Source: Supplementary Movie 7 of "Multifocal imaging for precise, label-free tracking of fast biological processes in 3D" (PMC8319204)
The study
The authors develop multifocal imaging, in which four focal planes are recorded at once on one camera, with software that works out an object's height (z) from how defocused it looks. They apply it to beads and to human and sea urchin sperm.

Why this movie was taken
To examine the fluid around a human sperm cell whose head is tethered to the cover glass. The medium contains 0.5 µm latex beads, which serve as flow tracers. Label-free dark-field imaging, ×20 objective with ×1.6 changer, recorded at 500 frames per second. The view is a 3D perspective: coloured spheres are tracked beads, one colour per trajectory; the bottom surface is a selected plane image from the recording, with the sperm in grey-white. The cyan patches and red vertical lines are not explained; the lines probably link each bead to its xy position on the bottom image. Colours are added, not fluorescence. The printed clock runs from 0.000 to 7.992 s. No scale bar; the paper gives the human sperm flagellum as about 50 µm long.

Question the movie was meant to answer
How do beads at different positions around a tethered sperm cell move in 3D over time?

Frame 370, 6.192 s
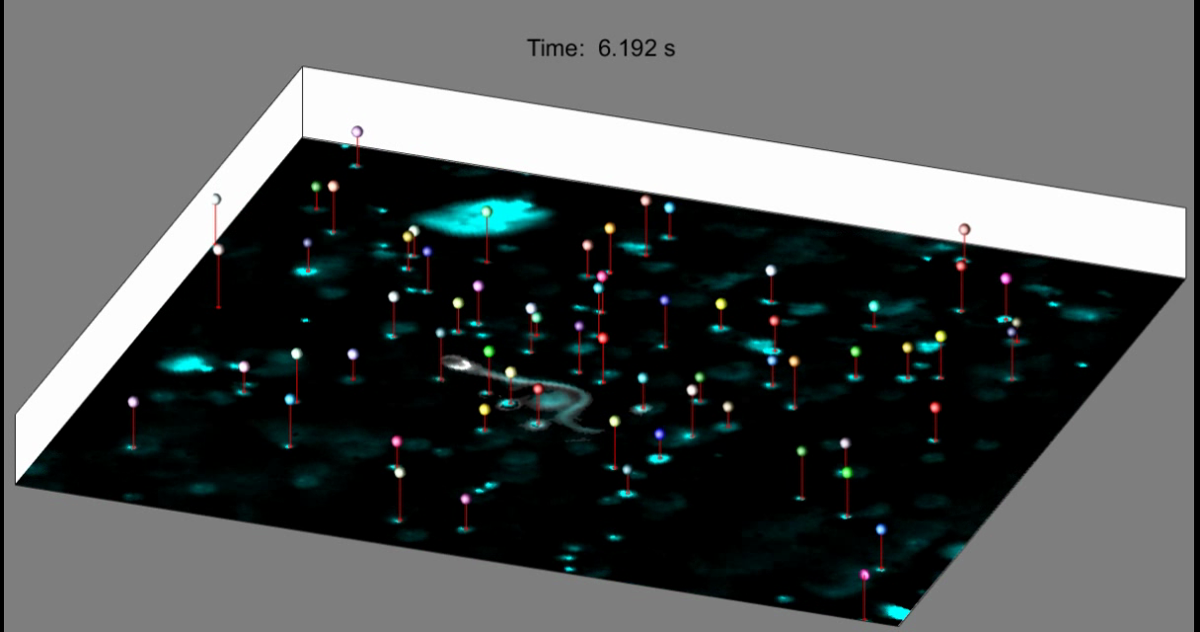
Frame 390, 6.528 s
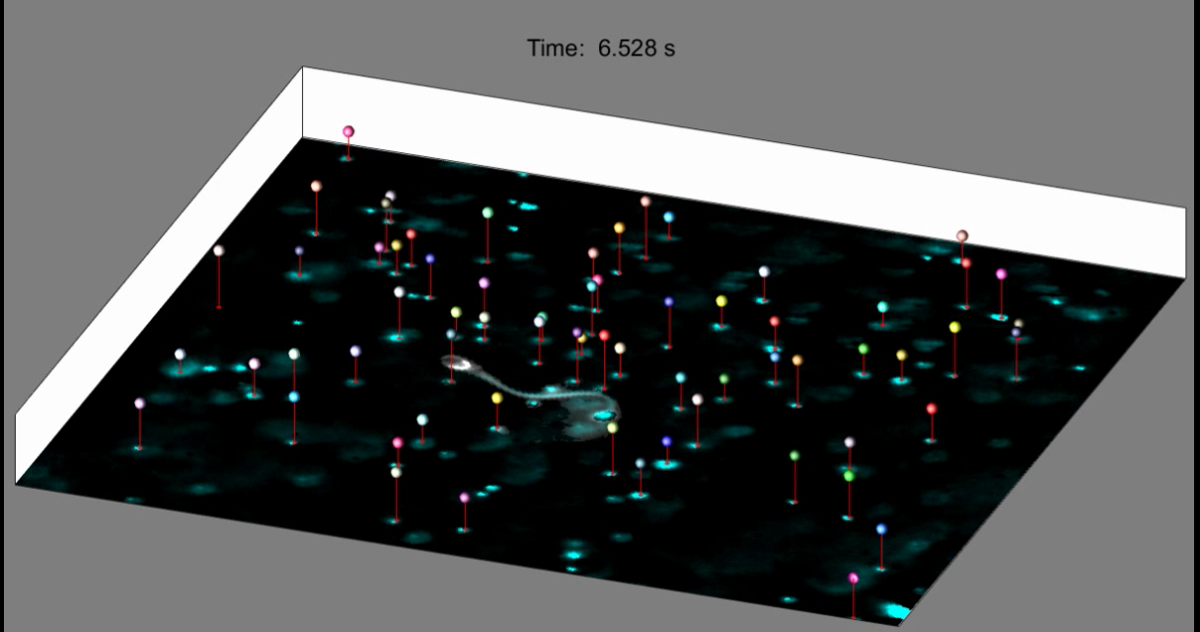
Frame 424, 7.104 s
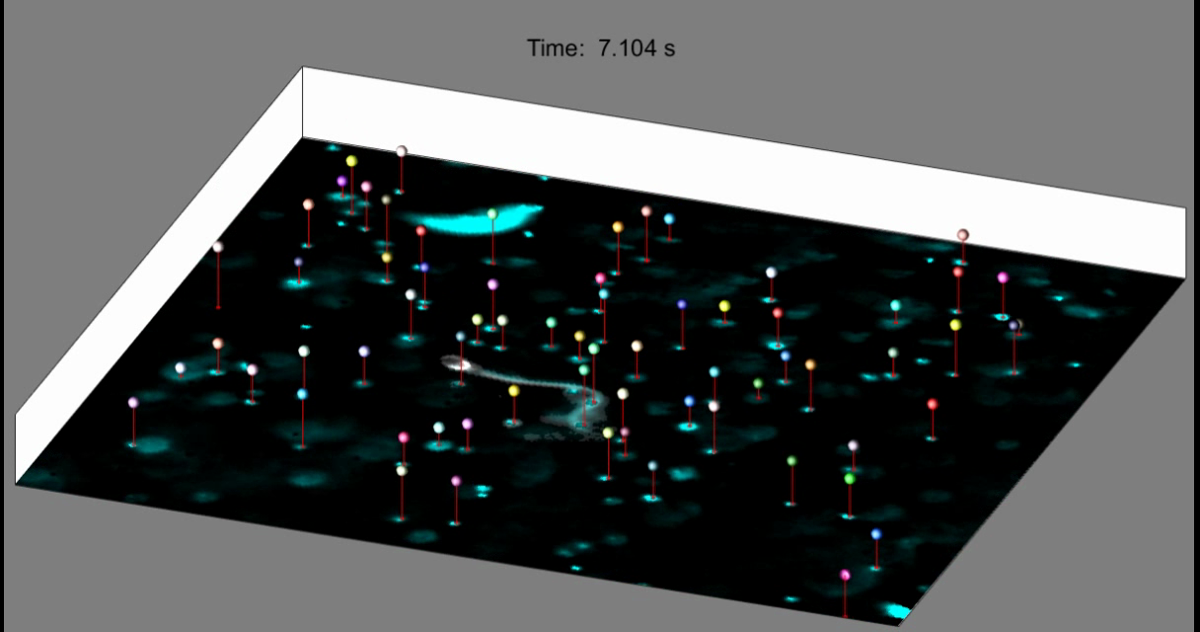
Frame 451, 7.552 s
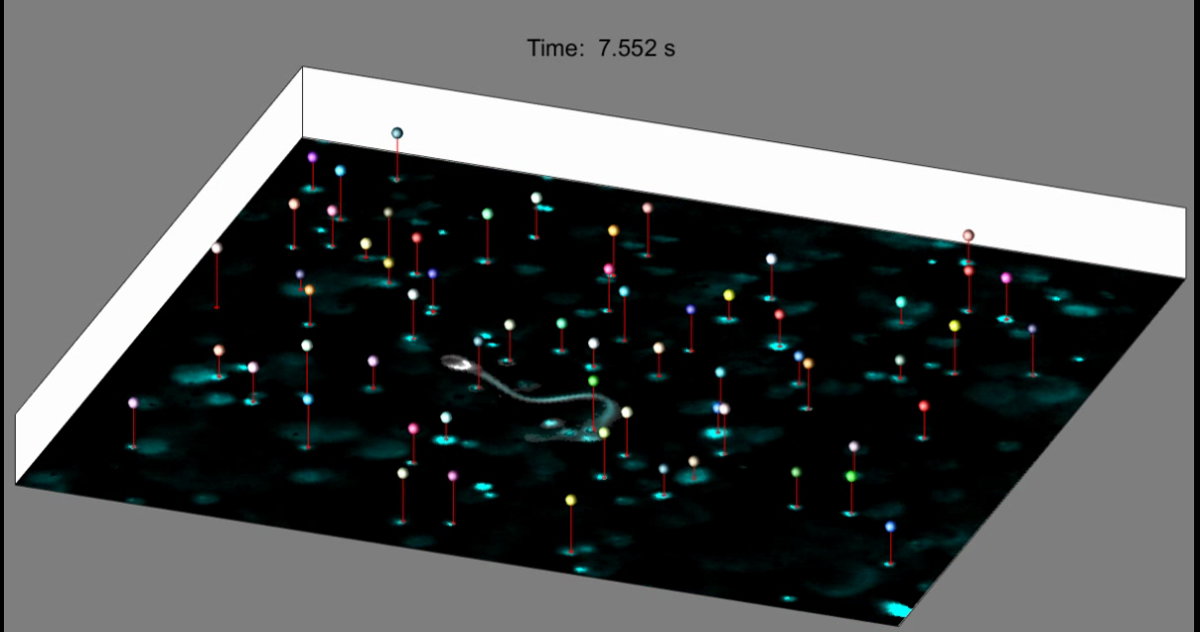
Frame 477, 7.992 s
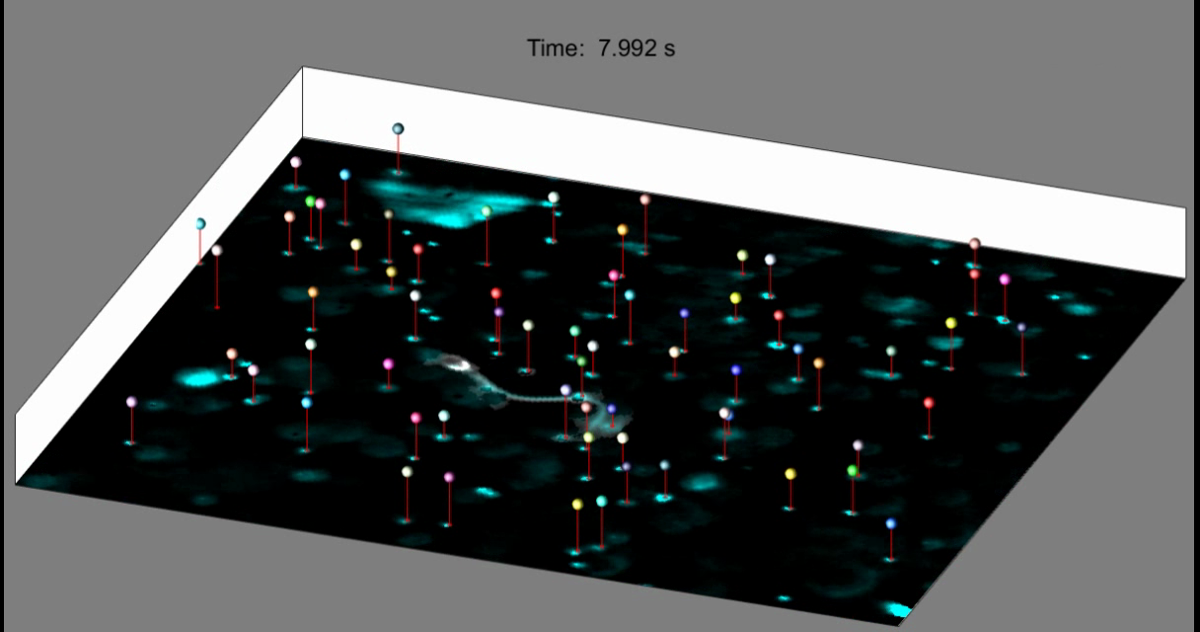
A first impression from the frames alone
The beat stops for about two cycles and restarts on its own. The notes, made from consecutive frames, record one smooth arc held from about 7.82 to 7.91 s, unbending by 7.93 s. The far patch keeps changing, so playback had not frozen. The beat was near 21 per second throughout the rest of the movie. The one bead followed at the distal shaft stalls with it, as low-Reynolds-number flow predicts. Possible causes are a lapse in bend initiation, a calcium-linked pause, or a snag of the distal flagellum on glass or a bead. Inference: a smooth arc along the whole shaft favours a global pause, while a local snag might leave proximal bends running.

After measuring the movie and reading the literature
Tethered human sperm tail briefly stops, then restarts
In one tethered human sperm cell, the visible part of a tail that had beaten about 21 times a second for nearly 8 seconds held almost still for about 0.1 s (roughly two beats), once, and then beat again; the cause cannot be settled from this movie.

What cannot be settled comes first. Whether the tail was caught or paused by itself needs raw 500 fps planes, heights and calcium, none of which is available here. The contact test that could be run went against a simple mechanical account: stationary debris at the outer tail does not predict slower beating (Spearman rho 0.00 and 0.02).

The stop itself is real, once in one cell in about 8 s. A human sperm held by its head normally sends bends down its tail without interruption, here at about 21 Hz. After undoing the perspective, I traced the near part of the tail in every frame. It normally shifts a median of 13.9 px per 16 ms. Between frames 466 and 472, about 7.808 to 7.912 s, six successive steps are under 4 px; no other run of even two occurs among 476 steps. Image correlation rises to 0.85-0.96, against a 99th percentile of 0.74 before. Clock and background advance, so playback was not frozen.

The stop is not a perfect freeze: the outer shaft settles until 468 and then creeps into a tighter arc. The tip is hidden among beads and glow, so a stop of the whole tail is not shown. The base already falters one beat earlier, its range falling to 8 degrees against a median of 25. It then stops and, at frame 473, leads the restart. The base next leans to 60 degrees, the most extreme angle seen, but the stroke is of normal size.

Two readings are close. A bead cluster sits where the bend passes, and the held shaft runs into it, which suggests a catch and release (about 45%, inference). Zone brightness is highest at the hold, but a still tail adds to that measure. Against it, bends passed the same beads without stopping, and heavy debris earlier stopped nothing. An intrinsic pause (about 40%) fits the early faltering and the base-led restart, but there is one event and no calcium record.

The claimed stall of nearby beads is not established: they were nearly as slow just before, and one sped up.

Free sperm in Movie 4 show no hold; Movies 5 and 6 could not be measured. The source paper neither mentions nor plots the stop. Achikanu 2019 describes J-shaped arrested human sperm. What remains new is a single brief stop inside a regular beat.

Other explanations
1. Intrinsic pause of bend initiation (calcium-linked or other), coincident with debris: about 40%. For: base falters one beat earlier and stops at once, smooth arc, restart led by the base. Against: 1 event only, in a cluttered moment; no calcium signal; not the tight J of known arrests. A gradual slowing beforehand is not supported (20.97 Hz in the last window before the stop, 20.44-21.9 Hz earlier).
2. Tail sticking to glass without beads: about 10%. Tail height is not shown.
3. Repeated plane images: under 1%.
4. Strobe effect of 16 ms sampling: about 2%; it would need a jump to a multiple of 62.5 Hz for six steps and back.
5. Beating wholly out of plane: about 2%; the shaft stays sharp.

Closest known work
Nearest, PMC6736438 (passages opened), Achikanu 2019: human sperm switch behaviour; type 4 is an arrested J-shaped or coiled flagellum with 100-500 ms bursts of activity, likened to freeze / freeze-flex (Burkman 1984, not opened). Same: reversible arrest of a human sperm tail. Differs, and all that is left as new: one ~0.1 s stop inside a steady 21 Hz beat, in a gentle arc; their 1 s scoring would not resolve it.
PMC8812456: calcium oscillations and switching in free human sperm, imaged at 10 Hz; no such short stop in passages read.
PMC4354980: transient attachment of mouse sperm at the base of the head, not a tail stop, in passages read.
PMC5680276: tethered human sperm; no match for pause, arrest, stopped, stall, bead.
PMC10916019: human sperm beating forces; no match for pause, stop, arrest.
Sea urchin quiescence is recalled only, not tested.

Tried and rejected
Repeated frames or clock: none. First tracker caught by beads, replaced. Whole-region frame differences miss the stop because moving debris dominates. Tracing beyond r about 85 px fails in the hold. Other stops: none. Contact dose against beating speed: no relation. Enlarged restart stroke: not supported as amplitude, only as a one-sided extreme. Slowing before the stop: not supported. Bead stall: not established. Movies 5 and 6: measure unusable. Tip and height not recoverable.

